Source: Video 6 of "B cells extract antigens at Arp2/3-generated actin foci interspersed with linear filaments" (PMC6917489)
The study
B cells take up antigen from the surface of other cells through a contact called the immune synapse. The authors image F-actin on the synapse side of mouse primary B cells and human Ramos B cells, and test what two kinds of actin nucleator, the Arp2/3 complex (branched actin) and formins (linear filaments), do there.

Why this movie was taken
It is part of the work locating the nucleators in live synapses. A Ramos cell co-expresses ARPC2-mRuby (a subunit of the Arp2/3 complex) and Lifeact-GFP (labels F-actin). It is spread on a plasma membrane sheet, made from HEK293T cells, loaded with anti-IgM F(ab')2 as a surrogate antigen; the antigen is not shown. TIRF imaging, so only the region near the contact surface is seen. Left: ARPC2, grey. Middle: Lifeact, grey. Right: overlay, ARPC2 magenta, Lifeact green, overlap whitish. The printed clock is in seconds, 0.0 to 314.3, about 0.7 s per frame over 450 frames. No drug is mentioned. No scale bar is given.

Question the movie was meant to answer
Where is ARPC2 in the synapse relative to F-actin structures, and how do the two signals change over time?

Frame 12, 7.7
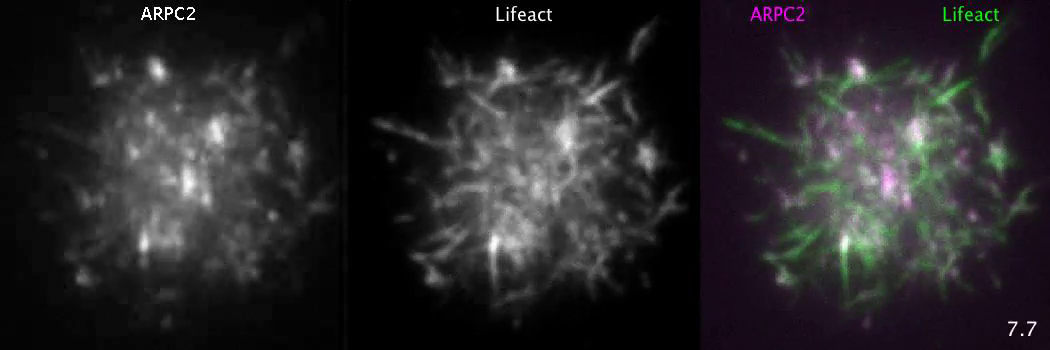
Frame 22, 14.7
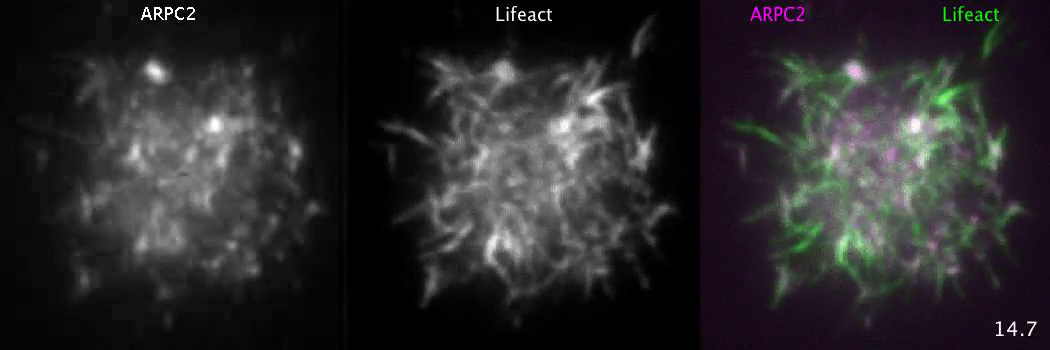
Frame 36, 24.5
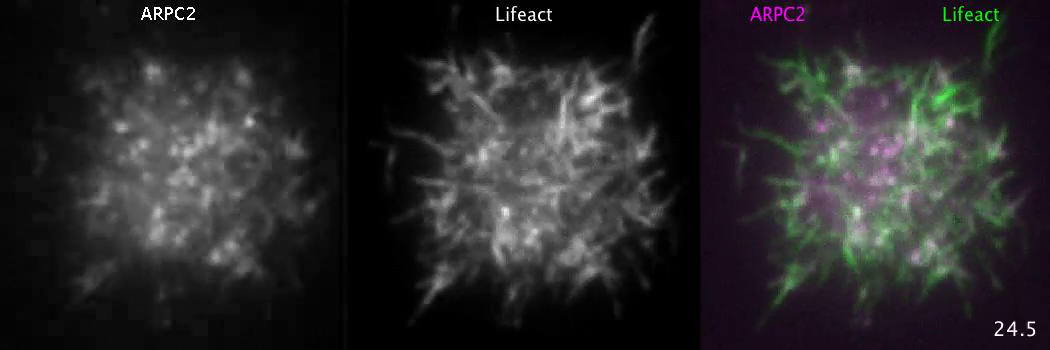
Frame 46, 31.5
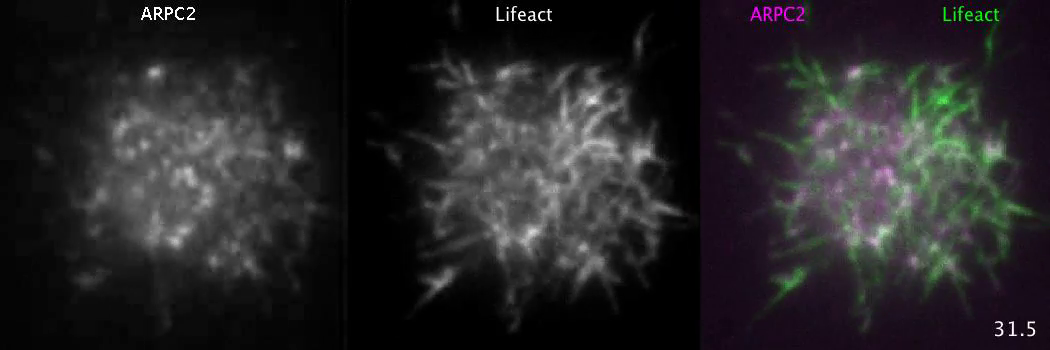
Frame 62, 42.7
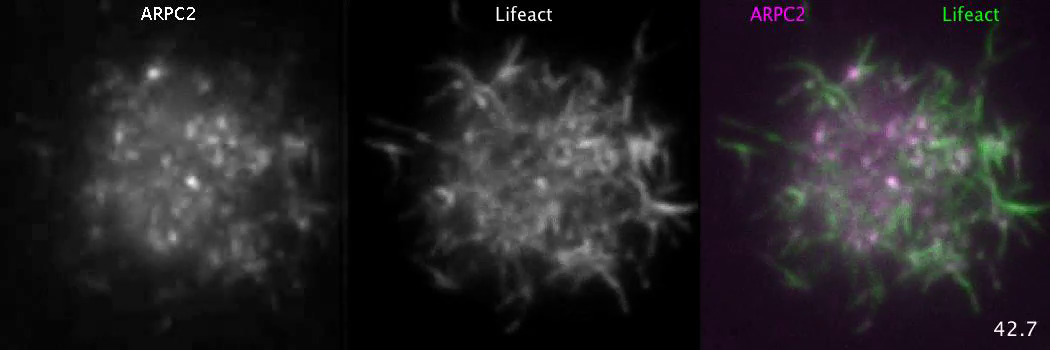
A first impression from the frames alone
One inner hub seems to fire Arp2/3 repeatedly across the whole movie. Seen: the large inner focus of 8-18 s, the ARPC2 patch and ring of 60-62 s, the ARPC2 bar of 105-107 s, the bar near 125 s and the long-lived site of about 220-314 s all fall in nearly the same small zone when contact sheets are compared. The upper marginal focus barely moves, so drift is a poor explanation. The notes treat these as separate sites. Inference: a local organiser that outlasts its actin, such as an antigen patch, receptor cluster, adhesion or docked organelle, may re-recruit the complex. By-eye matching in a crowded contact could exaggerate the coincidence.

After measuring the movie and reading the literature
Arp2/3 bursts return to several fixed synapse sites
In one B cell contact filmed for five minutes, bursts of the actin-branching Arp2/3 complex clustered at the same places more than chance predicts, but at several scattered sites rather than one special hub, and what marks those sites was not imaged.

The first reader saw successive Arp2/3 bursts in one small zone of a Ramos B cell synapse and proposed a local organiser that outlasts its actin. Two tests come out against the strong form. No single inner site beats the strict null: hub E has 7 bursts, equal to the 95% limit, and only the upper margin focus (8) exceeds it, yet that focus never switches off. And the cause cannot be tested here, because neither antigen nor membrane height was imaged.

What is seen, in one cell, is collective. The contact barely drifts. ARPC2 position memory decays at first, as short-lived foci should, then levels off at r=0.29 after 200 s; shifted copies give at most 0.04. The 96 bursts have 2.2 same-place partners more than 30 s away in time, against 0.8 when jittered locally, never matched in 1000 trials.

The hub zone holds 12 of the 96 bursts, but from two neighbouring sites with uncorrelated time courses. Removing it leaves the memory almost intact. Of nine chosen sites, six dip below the ordinary interior level at some time; hub E and two others do not, so they are better called persistent foci that flare. Whether the six truly go out between bursts was read from traces, not tested.

Antigen patches are a candidate mark. In one sister cell with labelled antigen (Video 11), average ARPC2 aligns with antigen, memory is stronger over antigen and bursts sit on antigen-rich spots; but Lifeact aligns no better than its null, the coarse match fails, and the maximum-count test is not significant. In Video 2 antigen persists while actin memory is weak, and 12 of 13 cells or clumps in Video 9, including anti-MHC ones, keep memory for 40 s. Lifeact memory under CK666 exceeds that in the DMSO cell. Fixed contact topography therefore stays at least as likely; the membrane dye in the paper is itself patchy. An additive optical pattern is too weak; a multiplicative one is unlikely but needs raw data.

The paper describes foci as stochastic and reports ARPC2 at antigen clusters, without testing return to old sites. The nearest paper opened, on T cells, reports continual Arp2/3 nucleation at moving receptor clusters. What is left as new is the count of recurrence at immobile positions in one cell. Simultaneous ARPC2, antigen and membrane-dye imaging in many cells would decide the cause.

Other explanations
1. Fixed contact topography (membrane closer to the glass, adhesions): about 40%, not excluded; the needed membrane-height channel does not exist for V6. For: Lifeact memory under CK666 (0.29) exceeds DMSO (0.15) and DIAPH1 memory (0.40) exceeds ARPC2's in V6 (0.29), so it is not Arp2/3-specific (different cells); present on anti-MHC sheets; membrane dye is patchy in Fig 3-suppl 1. Against: ARPC2 keeps 0.15 memory at 200 s after same-frame Lifeact regression, though a static single-channel pattern could do that; 6 of 9 sites dip below the interior median.
2. Persistent foci that fluctuate rather than re-fire: fits 3 of 9 sites (hub E, site E, margin) and is not formally excluded for the rest.
3. One special organiser (docked organelle, centrosome): about 8%. Against: two uncorrelated sub-sites, not exceptional.
4. Chance in a crowded contact: under 2% for collective clustering; not excluded for the hub's rank (7 events equals the null 95% maximum).
5. Fixed optics or compression pattern: about 5%. Background memory is 0.40 but amplitude 2.1 against 10.0 inside, too small if additive. A multiplicative pattern is argued against by dipping sites and by low memory in V2 and SMIFH2, possibly from other set-ups.
6. Drift or repeated frames: rejected.

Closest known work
Nearest: PMC4355629 (opened, passages): T cell foci show continual WASP/Arp2/3 nucleation at TCR microclusters that outlast their actin; same idea, but clusters move centripetally and nucleation is continual.
PMC6917489 (source, opened): same cells and constructs; individual foci, ARPC2 at antigen clusters, no recurrence test; its remark on continuous accumulation on invaginations (Natkanski 2013, not opened) is the direct precursor.
PMC5708734 (opened, passages): cortical actin nodes with brief N-WASP residence; no synapse.
PMC10715734, PMC8236648 (search openings only): moving B cell actin foci; pods with BCR microclusters.
Left as new: a count showing that ARPC2 bursts in one Ramos cell cluster at immobile positions over 200 s.

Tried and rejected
Single hub: rejected or unsupported by sub-site split, uncorrelated traces, hub exclusion and disc scan. Regular rhythm: no return peak in hub autocorrelation. Drift, repeated frames, additive fixed pattern. Antigen as a necessary cause: argued against by anti-MHC cells, 40 s scale only. Went against my reading: V11 maximum-count test p 0.08-0.69; V11 Lifeact-antigen match no better than null; low-pass match below null; weak V2 memory; CK666 memory above DMSO. Not run: null for dimming between bursts; site analysis after removing membrane height (no such channel). 99 of 662 grid positions (6 px, oversampled) show three or more on/off cycles, with no null, so cycle counts alone prove little. 8-bit compressed video, no scale bar: no absolute sizes or intensities claimed.

